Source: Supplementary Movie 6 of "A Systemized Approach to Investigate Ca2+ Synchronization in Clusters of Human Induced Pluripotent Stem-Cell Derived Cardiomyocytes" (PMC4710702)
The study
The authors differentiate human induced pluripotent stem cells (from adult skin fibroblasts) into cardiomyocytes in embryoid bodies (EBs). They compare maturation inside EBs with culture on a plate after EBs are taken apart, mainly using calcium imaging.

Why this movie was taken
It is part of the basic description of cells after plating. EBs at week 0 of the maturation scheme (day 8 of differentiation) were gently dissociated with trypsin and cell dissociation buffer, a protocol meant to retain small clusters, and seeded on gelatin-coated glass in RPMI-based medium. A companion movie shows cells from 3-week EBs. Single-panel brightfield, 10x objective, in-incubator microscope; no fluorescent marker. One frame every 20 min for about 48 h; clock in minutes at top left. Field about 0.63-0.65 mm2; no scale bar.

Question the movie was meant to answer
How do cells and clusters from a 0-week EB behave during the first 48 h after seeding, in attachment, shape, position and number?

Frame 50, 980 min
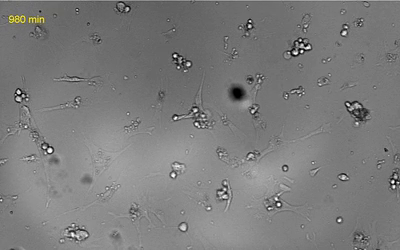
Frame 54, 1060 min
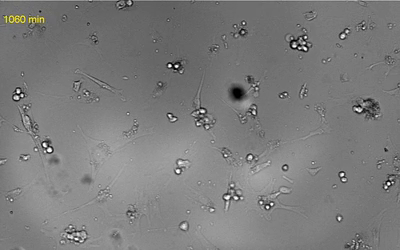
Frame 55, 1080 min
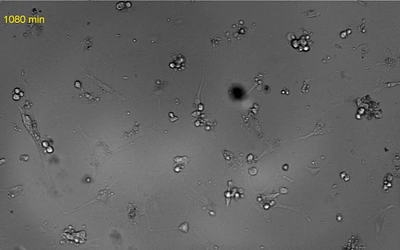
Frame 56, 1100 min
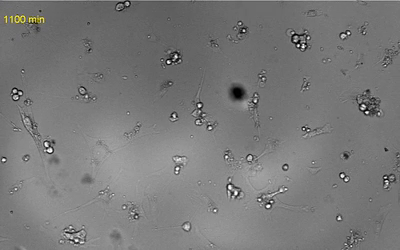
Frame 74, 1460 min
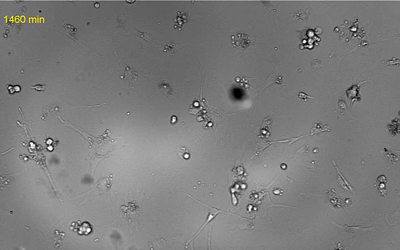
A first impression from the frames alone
Central cluster appears to reconnect with its own severed arm after about 12 hours, and the round remnant spreads on contact. Seen: the cluster's arm snaps after 1040 min and leaves a small rounded body that soon reads as a doublet. A doublet stays at nearly the same place, round, through about 1780 min. The cluster then extends a new arm to it, and by 1820 min a flat angular cell ends the arm where the doublet had been. The link breaks again by 1880 min. My earlier notes called this a late attacher; the position and persistence instead suggest it is the arm's own remnant. Inference: cell contact, through cadherins or local matrix, may trigger spreading in a cell that stayed round for 12 h alone.

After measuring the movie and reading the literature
Cluster sheds two cells, later retakes one
In one event, a clump of early heart-lineage cells lost two attached cells when its arm broke, met the same pair again about 12.7 hours later and seems to have pulled one back while the other flattened on the dish; whether contact caused the flattening was not tested, and the change seems to have begun before any visible touch.

What could not be tested comes first: this is one event in unlabelled brightfield at 20-min intervals, with no perturbation, so the cause of the spreading is untested.

The observation holds (1 of 1 event). In cells plated from a day-8 human cardiac embryoid body, a central cluster carries an arm made of a flat cell with a round cell on it. The arm breaks at 1020-1040 min and leaves both cells a short way from the cluster. They keep a flat base for about 100 min, round up and hardly move. The pair can be followed in every frame to 1780 min, with a median step of 1 px and no other object within 23 px. So it is the cluster's own remnant, but two cells rather than one severed piece.

A new arm lies near the pair from about 1460 min. They are joined at 1800 min, 12.7 h after the break. The pair then splits its fate. One cell becomes flat and angular and stays. The other forms the link, rounds on the arm tip and cannot be told from the cluster after 1960 min. That it was retaken is likely, not proved.

The proposed trigger, contact, is weakly supported. The cell that flattens dims by 2 SD at 1740 min and 4 SD at 1760 min, while its partner does not, and a gap to the arm remains at both times at every threshold. At 1780 min the loosest threshold already gives contact, and full flattening comes only on joining, so the lead time is short. A census of 69 ended round-object tracks found three clean isolated cells that changed to a flat or elongated shape with no visible cluster contact, and two more with debris or a partner touching. One of the three switches back and forth. A doublet beside a spread cell stayed round for about 20 h. Late spreading in this field thus does not require arm contact, though unseen filopodia or an accelerating effect here remain possible.

The paper reports shape change and migration, but I found no such event in Figures 1, 3 and 4, the supplement or the passages read. I recognised no repeat in Movies 7 and 8, which were not exhaustively searched. The nearest opened work shows human stem-cell pairs that part and approach again in 12 of 22 cases (PMC5428844) and transient adhesions in aggregating epithelial cells (PMC3422298). What remains is a well-traced single case of familiar behaviour.

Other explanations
1. Contact triggers spreading: about 20-25%. For: close timing, full flattening on joining, contact at frame 90 at the loosest threshold. Against: change at frame 89 with a gap at all thresholds; isolated cells do the same. Unseen filopodia, or contact speeding a started change, stay open.
2. Another doublet settled there: under 3%.
3. The remnant is one cell that divided near frames 59-61: 5-8%. It briefly looks like one body, but two bodies are seen at frames 38-58 and area is steady.
4. Mutual reach by the doublet: about 40% as a contributor; its centroid drifts 171 to 176 px and the partner is the linking piece. Compatible with the best reading.
5. The body on the arm tip at frames 95-98 is the arm rounding, not the partner: about 15%. For: outlines merge at frame 99. Against: a separate bright body runs through frames 91-98.
6. Focus or display artefact: under 3%; partner and surroundings do not dim together.

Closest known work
PMC5428844 (opened by passages): human embryonic stem cell pairs born by division; 12 of 22 first separate and then come closer again (maximum about 117 um, end about 42 um). Same: two related cells part and approach again over hours. Differs: sister stem cells on Matrigel, not a cluster shedding a pair, rejoining by an arm and retaking one cell.
PMC3422298 (opened by passages): MDCK cells collide, adhere and part, contact lifetimes about 4-10 h, shortened by an E-cadherin antibody. Same: transient adhesion in aggregation. Differs: cell type, collisions, no spreading onset; the link here lasts 60-80 min.
PMC4710702 (source, opened): general shape change and migration.
PMC3055898 (not opened): cadherin and Rac1 at new contacts; mechanism only.
Left as new: only this single traced case in iPSC-derived cardiac-lineage cells. Extension and retraction of cell contacts on soft gels is a memory lead not retrieved.

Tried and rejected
Replacement of the doublet, drift, duplicates, focus: rejected. Failed or adverse runs: control crops misplaced, redone; gap script gave no output, redone; the first census missed controls A and B, found no tracks in Video7 and crashed, so it is discarded; a check replaces it. Peak intensity hardly falls for control A, so its faceting is a visual judgement. A second arm-tip body appears to separate from the lower cluster at frames 64-68 near (275,187); no rejoining was seen in the panels to about frame 80, so shedding may recur but recapture does not repeat there. The census counts ended tracks, not unique cells, and gives no rate.

